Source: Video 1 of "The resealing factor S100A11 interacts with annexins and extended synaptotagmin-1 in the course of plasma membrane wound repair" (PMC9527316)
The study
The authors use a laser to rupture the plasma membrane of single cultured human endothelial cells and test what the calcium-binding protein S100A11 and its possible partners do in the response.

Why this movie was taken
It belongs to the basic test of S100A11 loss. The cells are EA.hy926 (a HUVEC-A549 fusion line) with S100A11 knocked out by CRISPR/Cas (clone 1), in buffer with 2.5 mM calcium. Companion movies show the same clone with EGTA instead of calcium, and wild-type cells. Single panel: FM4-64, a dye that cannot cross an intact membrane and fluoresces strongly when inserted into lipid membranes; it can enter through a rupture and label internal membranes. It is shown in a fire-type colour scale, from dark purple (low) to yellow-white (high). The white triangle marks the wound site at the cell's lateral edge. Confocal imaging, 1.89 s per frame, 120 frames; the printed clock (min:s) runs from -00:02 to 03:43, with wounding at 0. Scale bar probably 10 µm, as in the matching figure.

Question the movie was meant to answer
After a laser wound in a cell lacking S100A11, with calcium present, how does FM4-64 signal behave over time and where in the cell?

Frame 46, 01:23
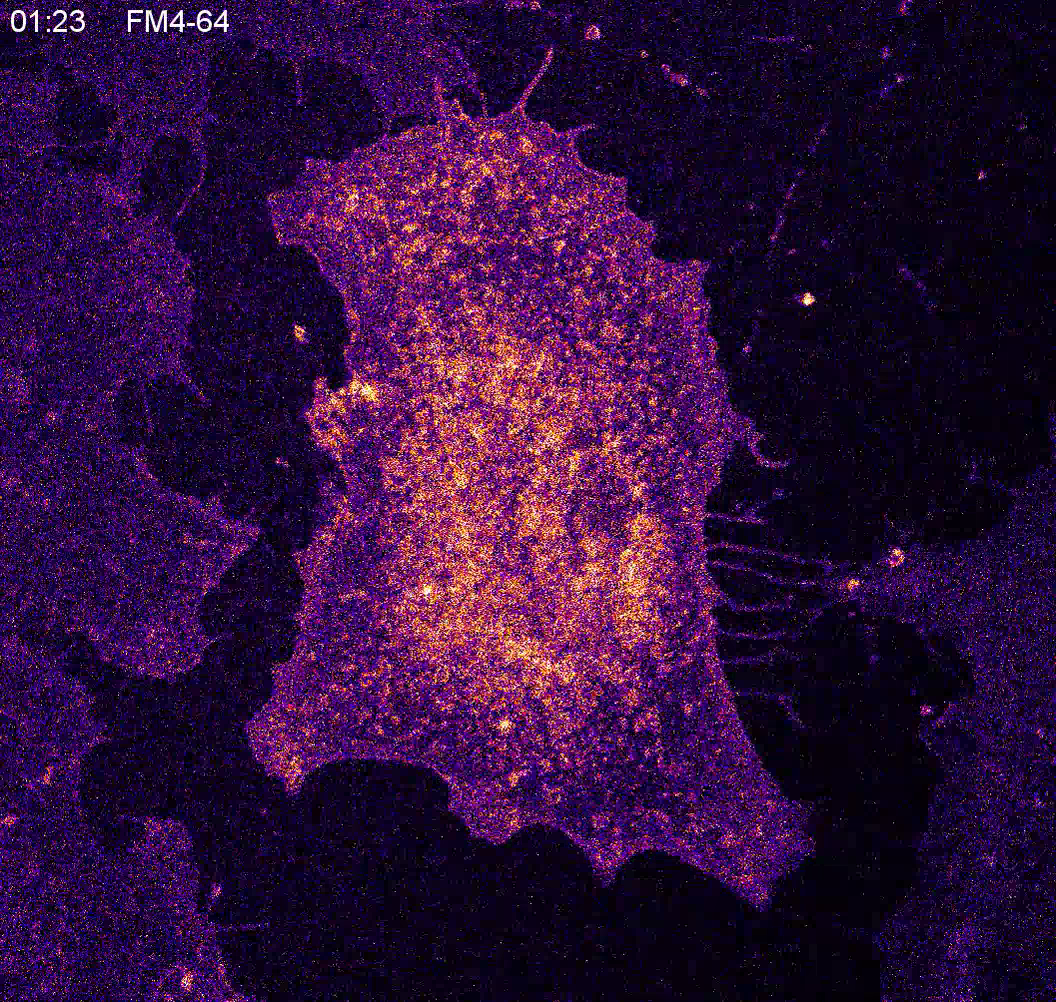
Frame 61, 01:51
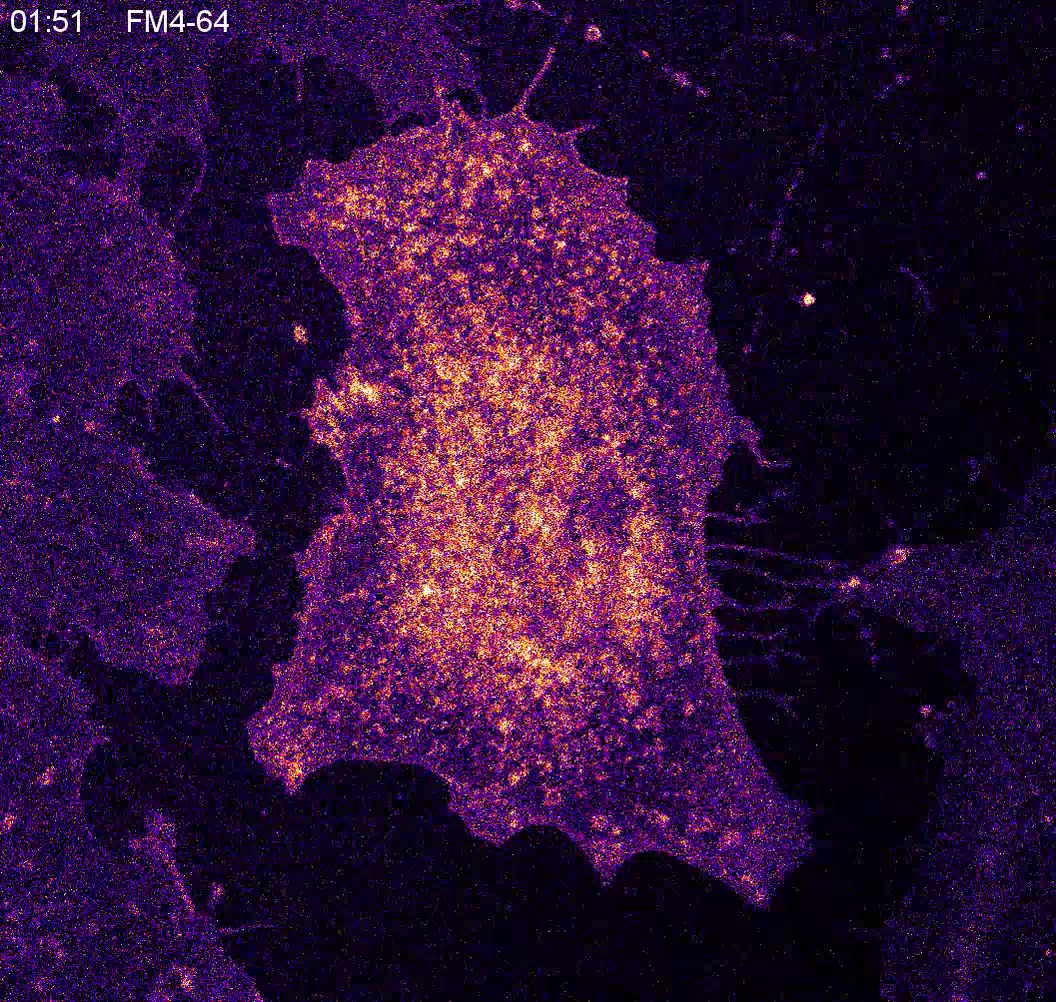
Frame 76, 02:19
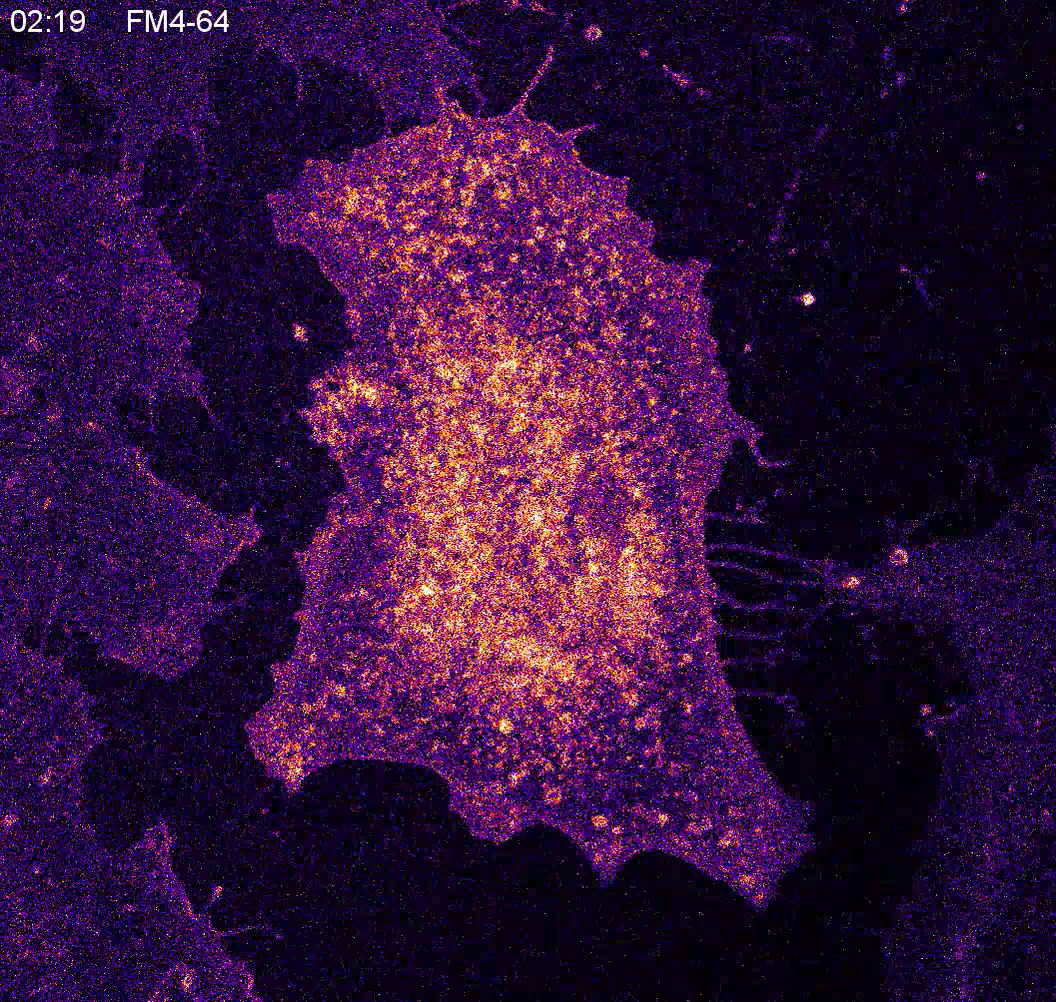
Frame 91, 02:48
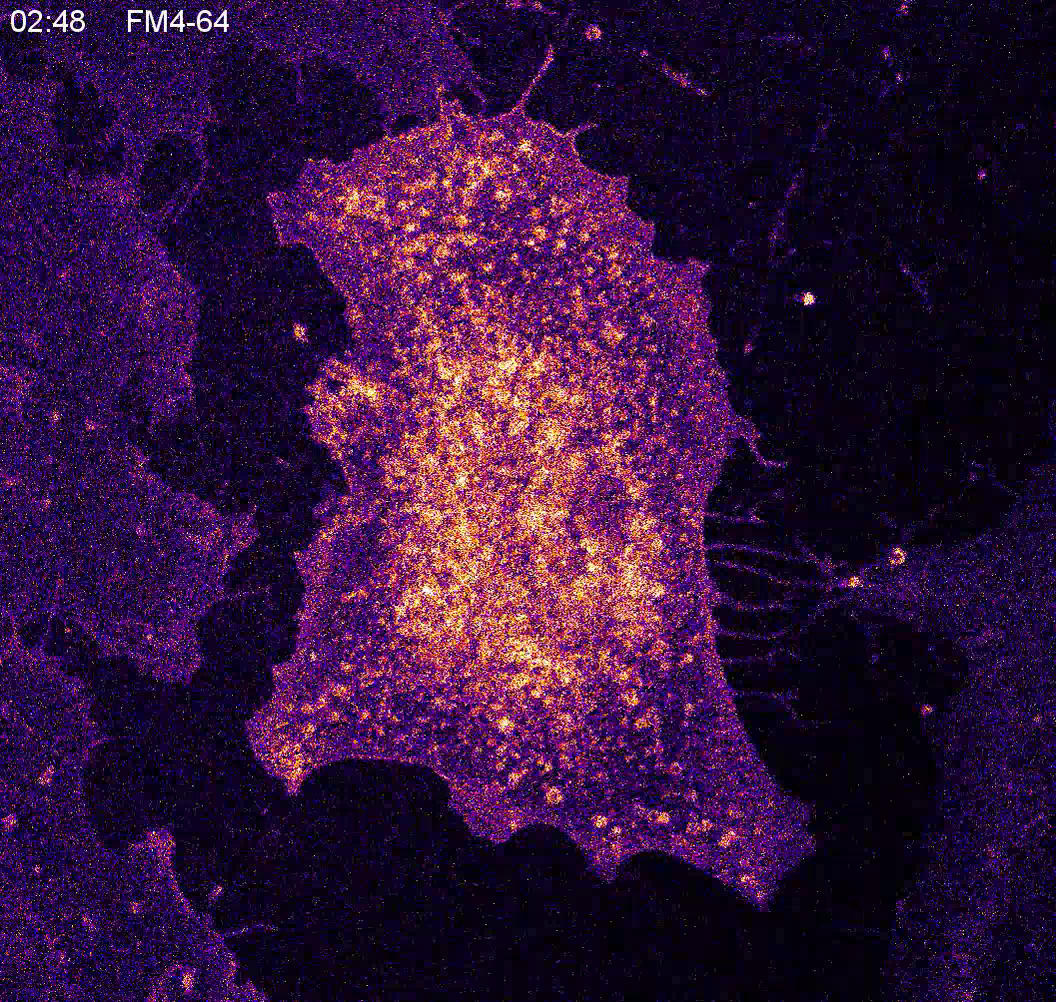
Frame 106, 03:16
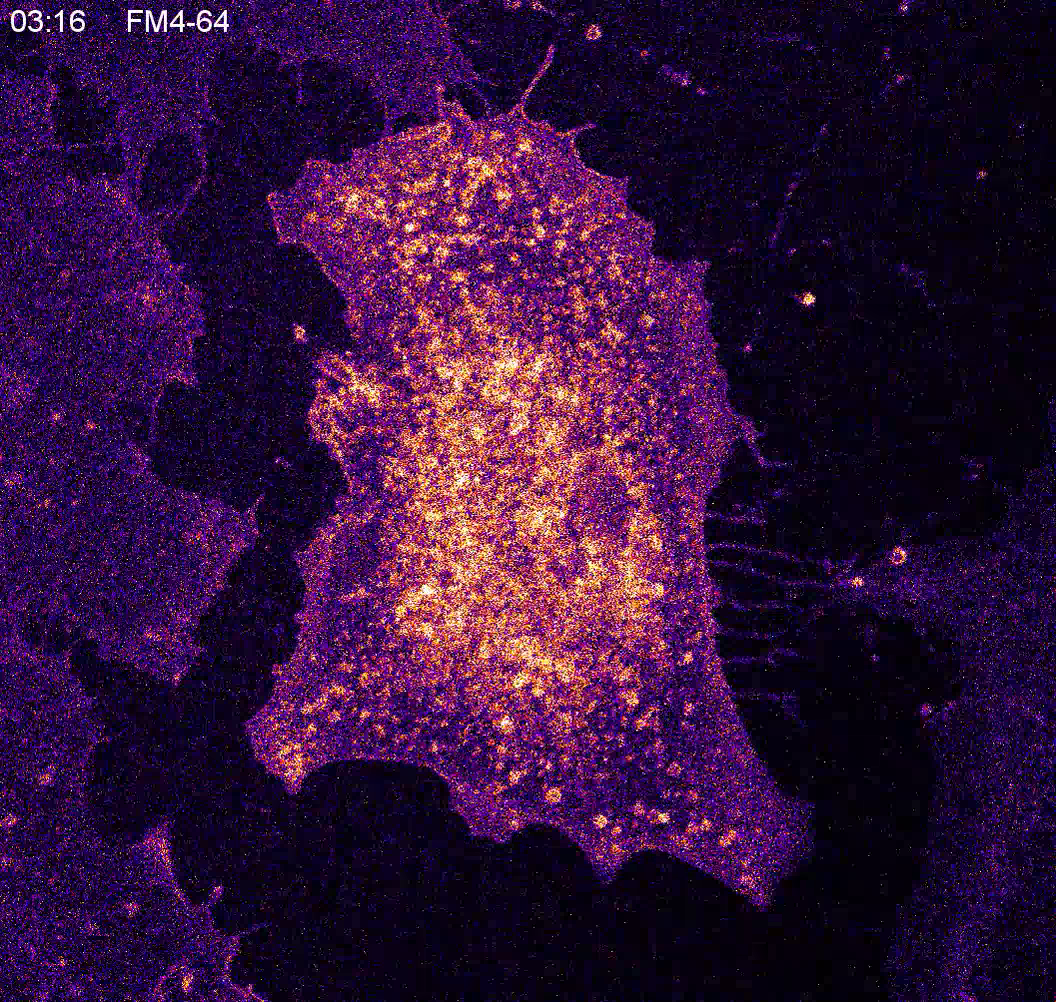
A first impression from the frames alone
Internal FM4-64 label changes from a fine grain to separate, rounded and partly ring-like bodies after the main dye entry. Frames: label at both ends is finely grainy during the first minute. It then resolves into discrete bodies about 1 µm across, some with dark centres from about 01:20, and these are clear by 02:19-02:48. The gaps between them do not obviously darken. Established: calcium overload in other cells can fragment or round mitochondria and vesiculate ER, and FM dyes also label endosomes and lysosomes. Inference: the pattern appears over a minute after dye has reached this cytoplasm, so dye arrival alone does not easily explain it. It may report slow organelle remodelling or swelling during a prolonged leak, and the background does not predict it. Slow dye transfer into particular organelles is the main rival.

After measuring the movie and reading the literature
Dye-filled rounded bodies in an unhealed wounded cell
In one cell whose laser wound did not seal, rounded bodies light up over about three minutes, and a few clearly start as rings and then fill in, which shows dye slowly entering some unidentified organelles and only suggests that the organelles changed shape.

When a wounded cell lacking S100A11 fails to reseal, FM4-64 leaks in and labels internal membranes. The reader saw grain turn into rounded, ring-like bodies and suggested slow organelle remodelling. No marker in these movies can identify the organelles or prove calcium as cause, and the main cell cannot show their shape before dye reaches them.

Seen: the bodies are real, but the order differs. Rings become recognisable about 47-68 s after wounding, then fill in; three cleanly fitted ones shrink from 1.3-1.6 um to 0.9-1.3 um. Of 18 automatically found rings in thin cytoplasm, 13 filled and 1 went the other way, though selection explains part of that. Most other bodies sit at fixed places, are faintly visible within seconds and gain contrast at constant width. Dye entry is continuous, so much of 'grain to bodies' is dye loading. The best glass debris spot stays in focus.

Did anything change shape? In Video 9, a knockout cell with fluorescent cytosol, organelles appear as holes independent of the dye. Of 37 late holes, 14 were absent before wounding and 13 already present. Of 149 bodies chosen by dye alone, 56 became new holes, 38% against 16% of random sites. Holes visible before wounding did not deepen overall, so thinning is not a complete explanation, but random sites also darken as cytosol recedes and hole area did not grow. This supports some formation of rounded bodies in that one cell, not swelling.

Calcium dependence is unsettled. The EGTA knockout cell shows dye in tubules, and at matched brightness has fewer rounded bodies (5.5-15 versus 23-47 per 1000 um2), yet its strict ring count rises as well. The wild-type calcium cell took up almost no dye. Rings repeat clearly in 1 of 2 other leaking calcium movies.

The best account, about 50%, is slow rim-to-interior dye loading plus rounding of some organelles, perhaps mitochondria. Dye loading alone is close behind (35%).

The paper does not describe this; Figure 1A shows the puncta and Figure S2 shows the EGTA cells without comment. Wound-induced rounding of mitochondria in worm epidermis (PMC7044169) and ring-looking uncoupled mitochondria (PMC5762872) are known. What remains new is the filling of rings by FM4-64, clear in one cell. A matrix marker imaged before and after wounding, with calcium and EGTA, would settle it.

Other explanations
1. Dye loading alone, shapes unchanged: about 35%. For: fixed sites, constant width, smooth brightening, early presence of most bodies; ring count rising under EGTA. Against: 14 of 37 YFP holes and 56 of 149 dye-marked bodies new in Video 9; EGTA tubules.
2. Identity: dilated or vesiculated ER, endosomes or lysosomes instead of mitochondria, about 30% within the main account. For: 0.9-1.6 um rings may be vacuoles; FM dyes label endosomes (established). Against: interiors fill, which suits inner membranes (inference). Not testable here.
3. Focus, flattening or noise: about 10-15%. For: Video 9 cytosol recedes; raw frames noisy; neighbour ring counts fluctuate 2-12. Against: best debris spot is steady and neighbours show no trend.
4. Saturation or display scaling: unlikely; 0.5-1.6% of pixels at or above 250.

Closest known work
Nearest opened: PMC7044169 (passages), wounding of C. elegans epidermis turns tubular mitochondria into spherical/oval fragments in seconds to minutes; MIRO-1 and calcium dependent (abstract). Same: wound-triggered rounding, time scale. Differs: worm epidermis, matrix marker, no dye-filling rings.
PMC5762872 (passages): uncoupled mitochondria become ring-looking spheroids within minutes without fission. Same: ring look, time scale. Differs: CCCP, no wound.
PMC11633230 (abstract only): calcium disruption fragments ER and mitochondria before necrosis. PMC8090859 (abstract only): ER copes with calcium overload after injury. Horn et al. 2020 seen only as a reference.
Left as new: only the rim-to-centre FM4-64 filling in a non-resealing endothelial cell, seen clearly in one cell.

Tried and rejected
First annulus template accepts filled discs: reported only as a rounded-body count (main 9 -> 47 hits, neighbours 9). First debris check used wrong coordinates; redone in a check. Average radial profiles hide rings because late-selected centres are bright. YFP maximum channel replaced by the unsaturated green channel. Checks stopped early and were redone. Faint streaks before rings are too weak to read as tubules. Calcium specificity from ring counts was dropped because the EGTA count rises as well.

